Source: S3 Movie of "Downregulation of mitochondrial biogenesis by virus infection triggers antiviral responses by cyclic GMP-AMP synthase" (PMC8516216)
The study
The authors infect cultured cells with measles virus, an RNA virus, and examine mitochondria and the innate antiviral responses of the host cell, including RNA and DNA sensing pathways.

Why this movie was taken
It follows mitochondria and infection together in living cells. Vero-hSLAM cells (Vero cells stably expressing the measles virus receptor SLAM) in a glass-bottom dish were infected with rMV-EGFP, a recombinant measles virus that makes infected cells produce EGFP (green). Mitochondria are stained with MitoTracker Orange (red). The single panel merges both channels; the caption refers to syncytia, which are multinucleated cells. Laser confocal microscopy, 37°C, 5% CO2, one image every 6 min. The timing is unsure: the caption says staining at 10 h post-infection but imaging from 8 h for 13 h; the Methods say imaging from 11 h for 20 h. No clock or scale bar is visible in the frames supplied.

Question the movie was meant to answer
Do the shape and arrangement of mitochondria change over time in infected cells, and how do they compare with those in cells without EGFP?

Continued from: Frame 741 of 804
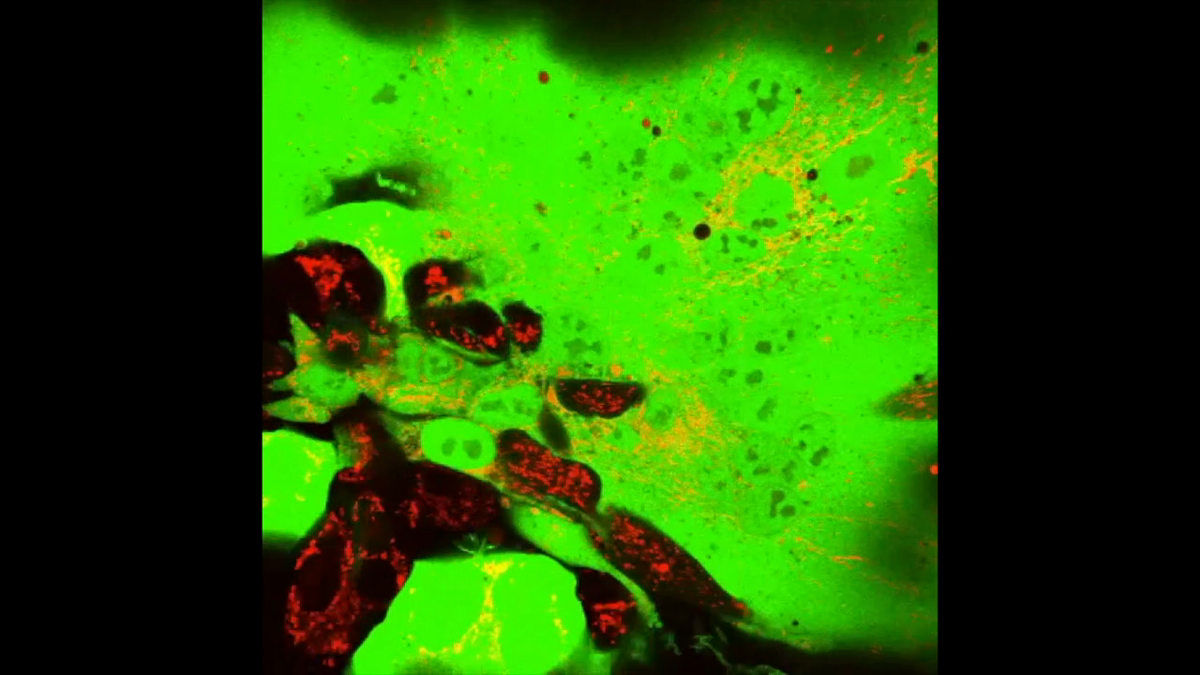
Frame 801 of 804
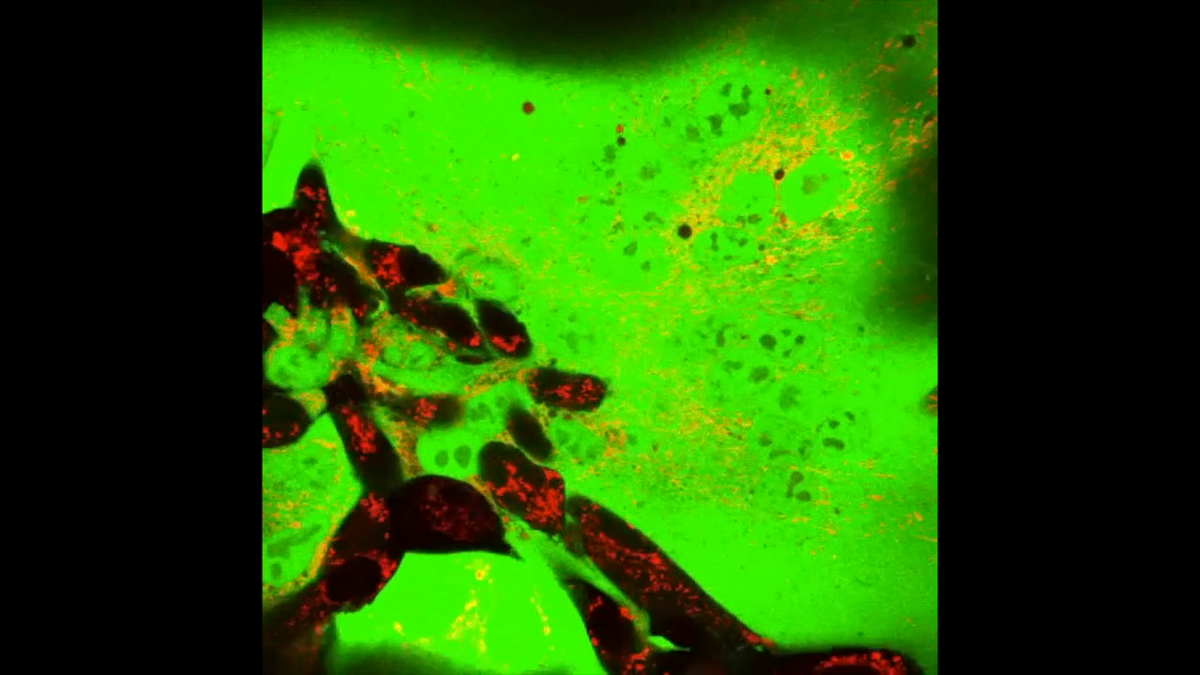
Measles fusion continues at the giant syncytium's margin, in two separate compartments. An EGFP-negative cell beside the dim bridge group fills over about 25 min to match its neighbours, its mitochondria still labelled. Deeper in the layer, a very bright compartment loses at least a fifth of its EGFP between two images as an adjoining EGFP-negative cell fills within about 12 min, including its nucleus, and its mitochondrial ring persists. This coupled loss and gain, faster than gradual expression would explain, strongly suggests an H/F-driven pore. The neighbouring bright cell beneath the layer shows no dilution, though its saturated EGFP could hide a small loss, so it probably remains a separate compartment.

The giant syncytium closes most of its remaining cleft, while EGFP-negative cells crowd together and squeeze an EGFP-filled strand between them. Its mitochondria gather into a dense meshwork around a cluster of at least three nuclei, probably by microtubule transport, while the older foci of the inner body and pool loosen into finer threads. The surviving EGFP-negative cells keep coarse clumps and short pieces. Mitochondria thus differ in arrangement between the two cell types. MitoTracker viewed alone shows that late infection has not abolished their label, even where EGFP masks it, but MitoTracker retention does not prove normal membrane potential.

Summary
Measles virus turns most of this Vero-hSLAM field into a giant multinucleated cell: EGFP-filled cytoplasm grows from about 5% of the field to over 90%. The recording holds 134 distinct images, so at 6 min per image it covers about 13 h, as the caption says. Viral genes, including EGFP, are expressed in the cytoplasm. In known biology, viral H binds SLAM on neighbours and F fuses the membranes. At frame 1, a few separate cells show EGFP. Within the first half hour (by frame 31) one edge cell dims as its neighbour fills, the first good sign of a fusion pore, and by frame 175 (about 3 h) another donor has lost some 70% of its EGFP to several cells. By frame 507 (8.4 h), several syncytia lie side by side with different EGFP levels. Around frame 595 (10 h) those levels converge as borders fade, and by frame 801 (13.3 h) the main compartments behave as one cytoplasm with many nuclei. EGFP also rises without visible recruitment, so expression probably continues. Mitochondria stay labelled and are repeatedly redistributed as cytoplasm spreads and mixes, probably along microtubules. Contact does not guarantee fusion: some EGFP-negative cells persist between syncytial lobes.

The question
Partly answered. Mitochondria in EGFP-positive cells change arrangement: distinct filaments (frame 1), long bundles in the stretched sheet (411), dense entangled foci in pool and sheet (507), foci still present in inner body and pool while the sheet's loosens (639), then a meshwork around a cluster of nuclei with finer threads elsewhere (801). The authors circle such foci in the MitoTracker-only movie of this same field, which also shows that much of the apparent late sparsity here is EGFP masking. EGFP-negative cells also change, from mostly perinuclear threads (frame 1) to coarse clumps and short pieces (801). The clearest difference is distribution across a large shared cytoplasm versus crowding in small, squeezed cells. The movie cannot show that infection causes fragmentation: one optical plane, possibly infected EGFP-negative cells and no mock-infected dish prevent that. In endothelial cells, measles infection lowered MitoTracker intensity and a fusion-inhibitory peptide prevented this (PMC11426520); here the label persists, but retained MitoTracker proves neither normal potential nor absence of mitochondrial DNA release.

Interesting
1. Some EGFP-negative cells resist fusion despite prolonged contact (frames 507–801), and one enclosed cell takes on EGFP only slowly after hours of contact (415–500). They may have little surface SLAM or a fusion-resistant membrane. The persistence is clear, the cause a guess. Stain surface SLAM and viral RNA, or raise SLAM in them and retest fusion.

2. Mitochondria converge into radiating, entangled foci in pool, sheet and inner body (445–700); the inner body and pool later loosen theirs while the sheet gathers a meshwork around at least three clustered nuclei (801). Centrosomes from fused cells may cluster and pool their microtubules. The foci are clear, the mechanism moderately likely. Label pericentrin and tubulin live, and depolymerize microtubules with nocodazole.

3. The brightest compartment beneath the layer shows no dilution beside the others (507–801, though saturated), and abutting syncytia keep sharp borders until a late merger. If viral H ties up or lowers surface SLAM, infected cells may fuse poorly with each other; lack of true contact is an alternative. Separation is fairly certain before the merger, the cause speculative. Map SLAM during infection, add a fusion-inhibitory peptide, and photoactivate a cytoplasmic tracer to detect pores.

